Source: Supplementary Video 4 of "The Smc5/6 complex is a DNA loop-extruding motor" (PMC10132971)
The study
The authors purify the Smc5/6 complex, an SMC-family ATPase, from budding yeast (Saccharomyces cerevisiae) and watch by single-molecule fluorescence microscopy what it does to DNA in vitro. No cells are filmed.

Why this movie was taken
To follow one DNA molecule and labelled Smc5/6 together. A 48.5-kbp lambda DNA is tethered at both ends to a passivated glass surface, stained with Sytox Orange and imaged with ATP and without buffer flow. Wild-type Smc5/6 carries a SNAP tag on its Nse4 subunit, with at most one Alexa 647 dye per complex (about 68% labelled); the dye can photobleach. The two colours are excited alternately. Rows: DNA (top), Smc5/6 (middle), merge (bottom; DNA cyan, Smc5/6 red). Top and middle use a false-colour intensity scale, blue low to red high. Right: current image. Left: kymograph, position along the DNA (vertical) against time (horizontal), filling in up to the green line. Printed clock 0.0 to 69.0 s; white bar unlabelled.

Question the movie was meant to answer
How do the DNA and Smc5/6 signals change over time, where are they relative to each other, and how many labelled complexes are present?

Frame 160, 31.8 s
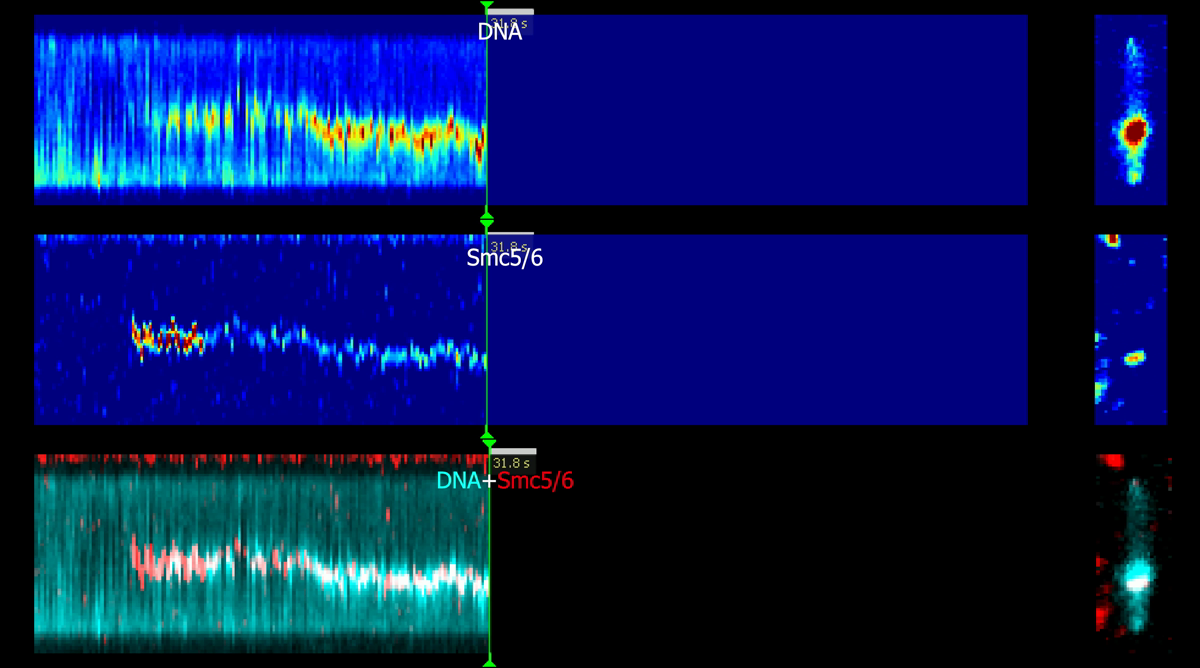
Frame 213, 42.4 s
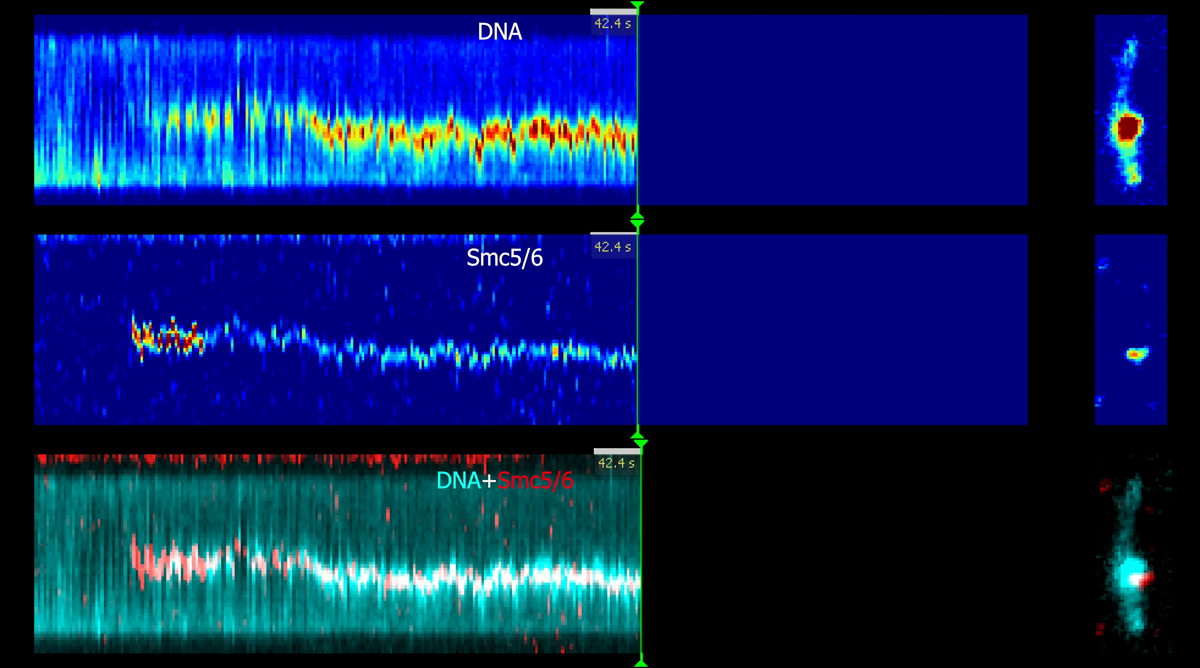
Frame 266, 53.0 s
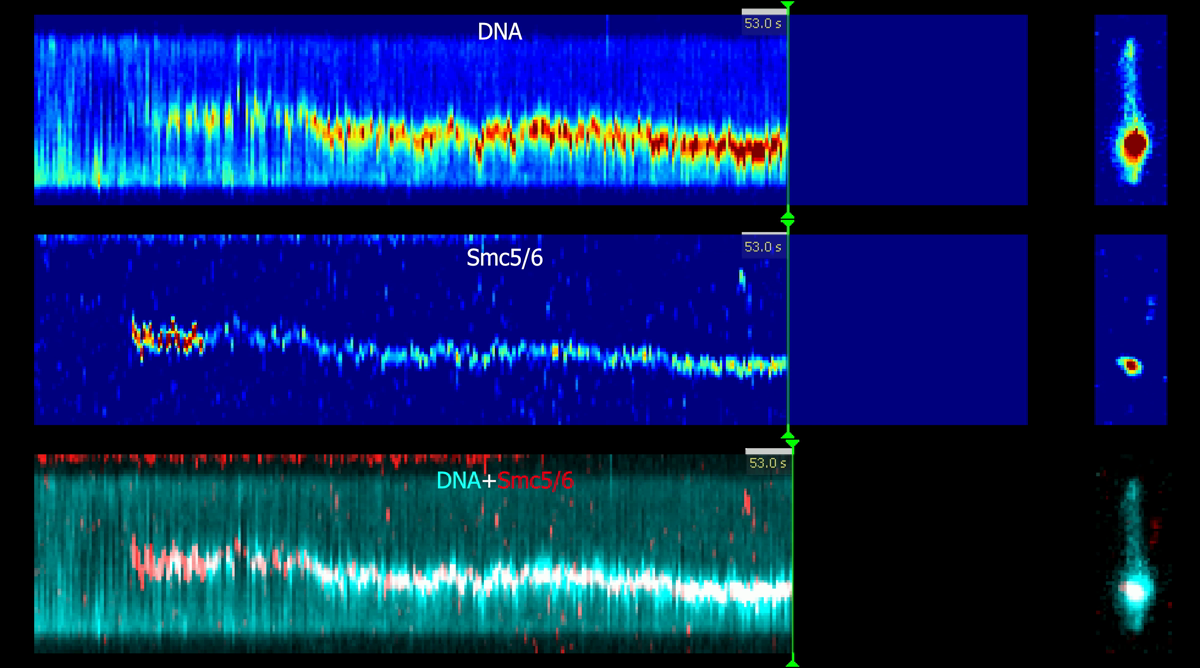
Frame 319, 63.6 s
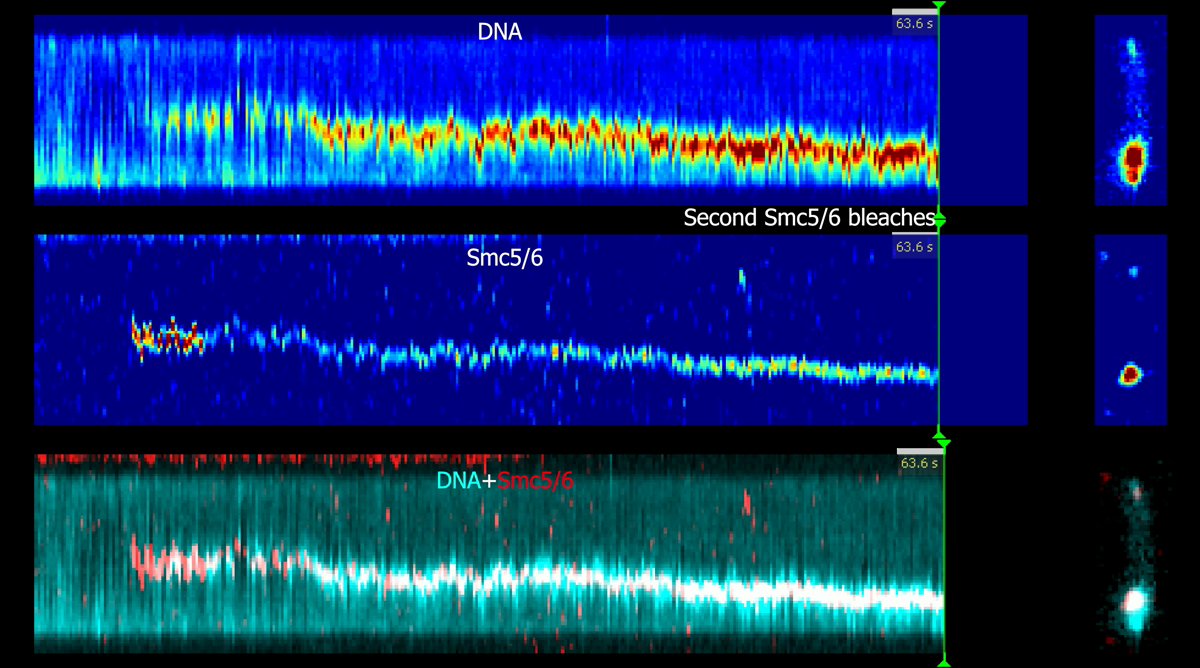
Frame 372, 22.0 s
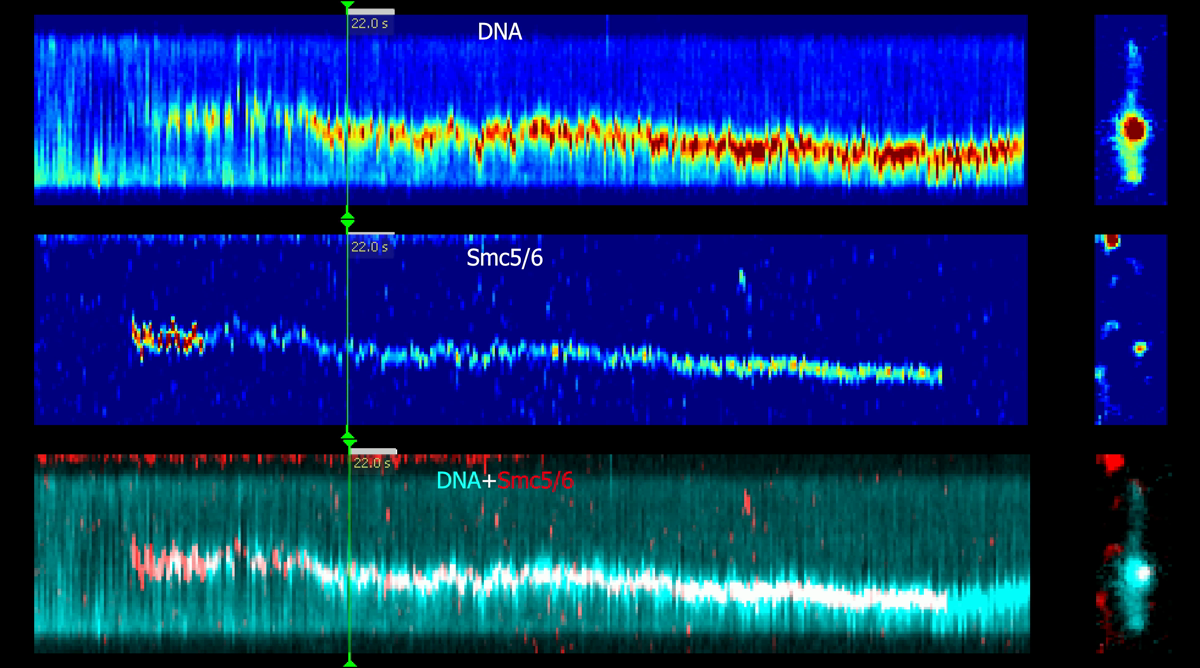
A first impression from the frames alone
Loop relocates in stop-and-go moves toward one tether after net growth has almost stopped. Seen: the focus and Nse4 move together at about 43-46 s and creep again at about 55-60 s, both in the direction of the 19.5-23 s shift, with dwells between and smaller displacements each time. The far arm lengthens but keeps about the same brightness per unit length. Established: two arms joined at a small, freely moving base should carry nearly equal tension, so position mainly reports how non-loop DNA is divided between them. Inference: DNA passes from the near arm to the far arm at nearly constant loop size. The loop base may travel as a unit, reel on one side while slipping on the other, or diffuse. The repeated direction leans against diffusion, but this is one molecule and the focus is near the top of the scale.

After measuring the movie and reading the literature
A finished DNA loop drifts along its DNA
In this one molecule the base of a Smc5/6-made DNA loop shifts along the DNA, passing DNA from one side to the other while the loop stays about the same size, a behaviour the source paper already describes as loop diffusion.

A Smc5/6 loop joins two arms of DNA running to fixed tethers. If its base shifts while the loop stays the same size, one arm must give DNA to the other. In this one molecule that is what is seen; why it shifts is untested, because no loop here is followed after ATP is removed.

The moves are real. The DNA focus shifts about 16 rows near 20 s, 12.3 (SE 1.7) near 43-46 s and 8.0 (SE 1.9) near 55-60 s, with a dwell between the last two. The remaining Nse4 dye, tracked independently, follows (r = 0.87). The DNA ends stay put.

The near arm looks twice as bright per length as the far arm, but bare DNA already shows this gradient. After correcting for it the arms are similar, though 36 v 47 at 60-63 s. Under 4 of 4 corrections the near arm loses DNA and the far arm gains it between 40-43 s and 58-63 s, while the loop fraction changes by -0.04 to +0.02. Uncorrected, it rises from 0.54 to 0.60. So the growth that Fig. 2g plots for this molecule may be partly a brightness gradient. Clipping of the focus keeps this an inference. The same budget did not come out in Video 6, where loop fraction fell as the loop left the tether, without flat-field; Video 2 is too clipped.

A preferred direction is not supported. The cited window ends at the extreme of the path: the loop moves back 3.7 rows by 34-38 s and 6.2 after 64 s. Undirected walks give the net move in 8.5% of simulations and the MSD exponent in 16%; the 43-46 s shift alone reaches p = 0.041, but was chosen after looking. A drift term helps to 63.6 s and not over the full record. Loops in 2 of 2 other no-flow loop movies move both ways. Short active bouts remain possible.

The source paper reports the behaviour: halted loops occasionally moved in either direction, which it calls diffusion, shown in Extended Data Fig. 2b-d. Fig. 2f is this molecule, with its retreat and a renewed approach. Four more loops wander in Extended Data Fig. 5, and Fig. 3e shows the Video 6 loop doing so. A later preprint cites single-molecule work in which SMC loops switch sides, slip and slide.

This is a correct sighting of known behaviour. What is left is a small technical caution from one loop: a brightness gradient along the DNA can pass for loop growth when the loop drifts.

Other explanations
1. Directed bouts (travel of the base, or reeling on one side with slipping on the other): about 20%. For: one shift at p = 0.041 uncorrected, dwells, superlinear MSD. Against: reversals in this loop, full-record drift not significant, other loops go both ways.
2. Reeling from the near arm that truly enlarges the loop: about 14%. For: uncorrected loop fraction 0.542 to 0.597; linear flat-field +0.023; growth is seen before 40 s under all flat-fields (for example 0.497 to 0.541); Fig. 2g plots about 6 to 9 kbp. Against: far arm gains what near arm loses; clipped-excluded flat-fielded focus does not grow.
3. Stage drift or a released DNA end: about 1%; DNA ends stay in place.
4. Thermal jitter of a fixed base explains the fast noise (MSD flat near 54 at 2-4 s), not shifts lasting 10 s or more.

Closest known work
PMC10132971 (source, opened): nearest; same behaviour and same molecule, called diffusion. Left over: only this molecule's arm budget after correcting the brightness gradient.
PMC13370939 (preprint, opened): citing its ref. 24, says cohesin and SMC5/6 extrude asymmetrically with strand switching, and that loop growth is interrupted by free diffusion and slipping, with loop sliding observed. Ref. 24 itself was not found or read.
PMC10132984 (opened): cohesin reels from one side then the other; different complex, with growth.
PMC7316503 (not opened): loop symmetry in Xenopus extract; background only.

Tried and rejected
Raw loop growth after 43 s: not robust, vanishes under 3 of 4 flat-fields and is +0.023 under the fourth. Steady shrinking of moves: not significant. Repeated direction as evidence against diffusion: not upheld on the full record. DNA-centred Nse4 tracking: replaced by an independent track. Tracking before 18 s jumped to the bright tether end; 8-17.5 s discarded.
Video 6 budget, against my reading: comparing near-tether and away positions, loop fraction 0.68 v 0.59, upper arm 0.02 v 0.09, lower arm 0.30 v 0.32; the arm that should shrink did not. No flat-field and an arm window cut by the tether make it inconclusive, but it does not support constant size there. Video 2: focus too clipped for a budget.

